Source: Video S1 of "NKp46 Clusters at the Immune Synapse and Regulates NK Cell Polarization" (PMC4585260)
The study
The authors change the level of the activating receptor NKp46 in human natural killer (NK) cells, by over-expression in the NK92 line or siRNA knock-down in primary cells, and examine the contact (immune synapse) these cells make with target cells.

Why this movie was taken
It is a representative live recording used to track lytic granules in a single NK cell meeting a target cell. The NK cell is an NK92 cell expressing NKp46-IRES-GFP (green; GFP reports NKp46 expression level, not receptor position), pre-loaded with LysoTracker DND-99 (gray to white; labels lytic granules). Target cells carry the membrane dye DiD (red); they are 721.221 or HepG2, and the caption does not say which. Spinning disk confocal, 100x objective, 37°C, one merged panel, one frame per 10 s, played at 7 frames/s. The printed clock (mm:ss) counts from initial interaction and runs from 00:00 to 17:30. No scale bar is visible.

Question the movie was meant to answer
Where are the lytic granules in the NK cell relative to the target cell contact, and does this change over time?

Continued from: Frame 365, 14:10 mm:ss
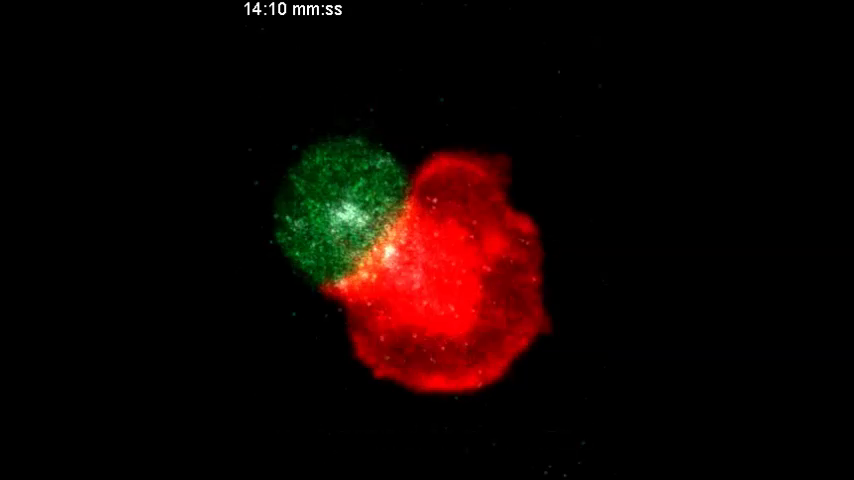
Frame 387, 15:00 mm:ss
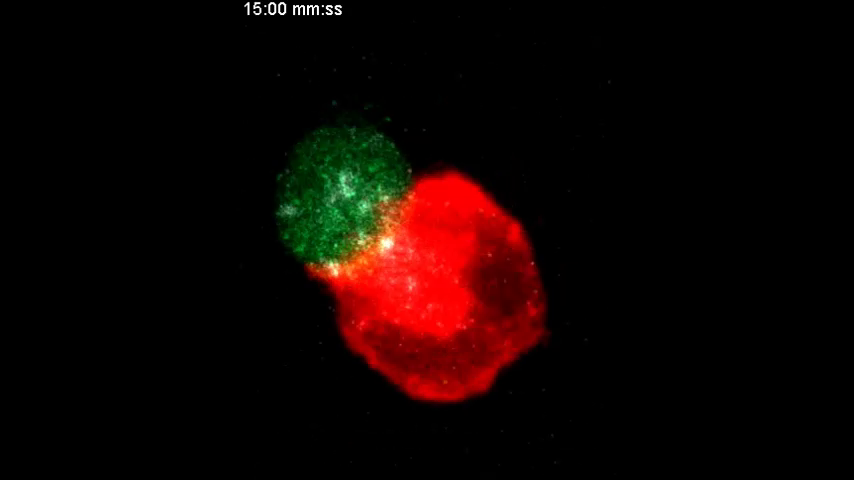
The NK cell keeps a granule clump at mid-synapse while its main store loosens behind it. The clump is slightly larger at 14:20 than at 14:10 and stays almost in place through 15:00, even as the NK cell's lower end draws up. This stability favours tethering near the membrane; because it abuts LysoTracker-bright target organelles, some of its signal may come from the target side. A second group brightens at the lower contact margin by 15:00.

The main store breaks into looser clumps from about 14:40 and moves away from the contact with the NK cell body. Some granules now lie between it and the synapse, perhaps travelling there individually, but no crossing is seen and focus could reveal them too. A docked centrosome remains unlikely.

The target turns its DiD-rich interior to the NK cell, while a growing DiD-poor region, probably including the nucleus, lies at its far side, the reverse of the arrangement at 02:50. Whole-cell rotation or movement of its endosomes toward the contact could do this. It also reabsorbs its upper lobe: the ragged edge retracts by 14:30, then DiD signal fills the dome. A brief outer-side spike withdraws. The rim remains intact.

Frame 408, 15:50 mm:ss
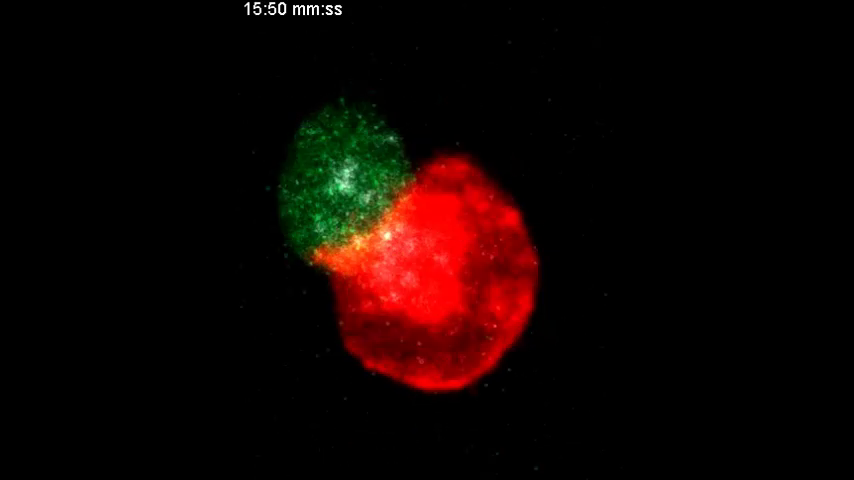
The NK cell still holds granules at mid-synapse, but less LysoTracker signal remains there. The contact clump is compact and bright through 15:20, then shrinks to a small spot by 15:50 without moving along the interface. The group at the lower margin, bright at 15:00, fades within about 20 s. Granule fusion would remove signal this way, but contact groups have faded and returned before, so dispersal or lost focus fits equally well.

The main store regathers from loose clumps into a central focus from about 15:30, suggesting renewed dynein-driven convergence. Its gap to the contact hardly changes as the NK cell lengthens away from the target, so the centrosome, if it is there, has probably not docked.

The target's LysoTracker signal brightens further into a clumpy cloud pressed against the synapse. It grows as the NK clump shrinks, so granule contents or dye could have crossed, but the cloud began earlier and is more easily read as target organelles collecting there. The target also smooths its angular outer side and rounds up, probably by cortical contraction, while raising a dimmer dome beside the upper contact edge by 15:40. The dome could be protrusion or bleb; the rim remains intact.

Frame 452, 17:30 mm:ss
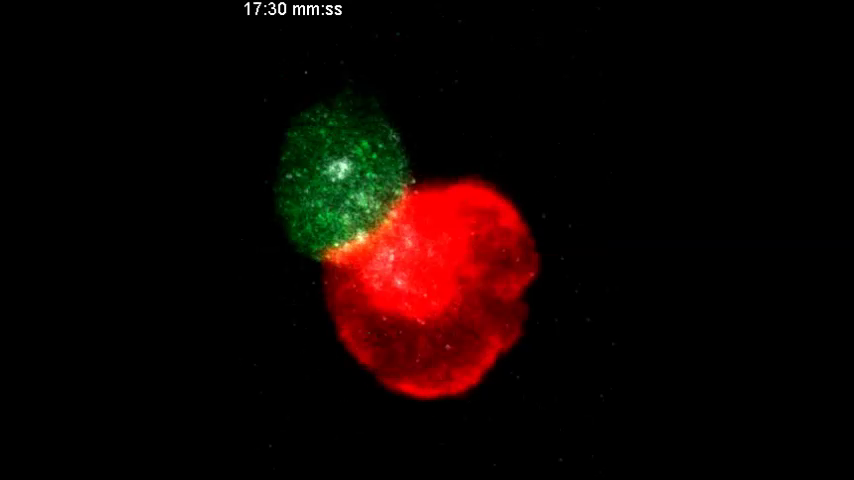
The NK cell ends the recording with fewer granules at its synapse and its main store still unpolarized. The mid-synapse LysoTracker clump partly recovers at 16:00, so its shrinkage at 15:50 was not all release. By 16:20 it spreads into looser signal, and a compact group appears at the lower contact margin by 16:40, fades, and is replaced by specks and a small clump on the NK side of the interface by 17:30. From 17:00 the contact signal is about a third below its 16:00-16:50 level with no gain elsewhere in the cell. Some granules may have fused, but shuffling along the cortex, bleaching or focus could do the same.

The main store condenses into a brighter focus but drifts slightly away from the contact, leaving looser granules between them. Convergence therefore persists, and a centrosome at this focus has probably not docked.

The target's LysoTracker cloud persists, nearly all of it close behind the synapse, so the target side is now more polarized than the NK cell's main store. The GFP-DiD overlap narrows to a thin band as the target withdraws its upper dome, favouring reversible protrusion. From about 17:00 the target's outer side becomes notched and lobed, from contraction or early blebbing; no rupture is visible, so killing remains undemonstrated.

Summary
An NK cell kills by bringing acidic lytic granules to its contact with a target and releasing perforin and granzymes there. Known from other work, dynein gathers granules at the centrosome before the cell commits to killing, and the centrosome then moves to the synapse (PMC9088006). At 00:00 this NKp46-over-expressing cell already adheres, with its largest LysoTracker cluster at the far pole. The two cells first overlap broadly and reversibly, then tighten their contact by 02:50. The granules draw into a compact focus by 01:00 but then approach the contact mainly because the cell shortens. Small groups appear at the synapse briefly at 05:20, from 06:40 to 08:00, and again from 08:40. The strongest polarization comes between 11:10 and 12:00, when the contact's share of the LysoTracker signal rises from about a fifth to about half. The main store reaches only mid-cell, at 12:40-14:20, then drifts back. Meanwhile LysoTracker signal builds up inside the target and collects behind the synapse. The target stays motile with an intact outline; neither release nor killing is shown.

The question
Largely answered for this cell. Nearly all granule signal lies away from the contact until 06:40, about a fifth lies at the contact around 10:40, and about half at 12:00, when the authors' label calls the granules polarized. The signal elsewhere falls as the contact signal rises, so the change looks like redistribution. Polarization is incomplete and partly reversible: the main store stays separate, and by 17:00-17:30 about a third of the signal remains at the contact. Changes in cell shape, overlap, focus and nearby target signal limit the estimates. One cell without a control cannot show that NKp46 level caused the movement.

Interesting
1. The NK cell fills its contact pool before its main store reaches mid-cell. Granules may leave the store singly or be recruited locally, ahead of the centrosome. Confidence in the order is moderate; in the route, low, because no crossing is seen. Photoconverting the main store while imaging a centrosome marker in 3D would test this.

2. The contact pool repeatedly fades and recovers (07:10-10:40, and partly at 15:20-16:00), and drops by a third at 12:10. Granules may shuffle along the cortex, with or without some fusion. The fluctuation is fairly certain; its cause is not. Fast volumetric imaging with a LAMP1-pHluorin fusion reporter would separate release from movement.

3. The target appears to polarize too. Its LysoTracker signal rises several-fold after 11:00, and the part lying close to the NK cell grows from about a third at 06:00 to about nine tenths at the end, while its DiD-rich interior turns to face the synapse. Melanoma cells move late endosomes and lysosomes to the contact with killer T cells, where they blunt perforin (PMC4785227), and multivesicular bodies gather at the NK contact in breast cancer cells (PMC11458426). The build-up is fairly certain; its identity is not, since dye leaked from the NK cell, transferred granule contents or DiD bleed-through could contribute. Targets with tagged lysosomes, single-dye controls and a perforin-pore indicator such as propidium iodide would test this.

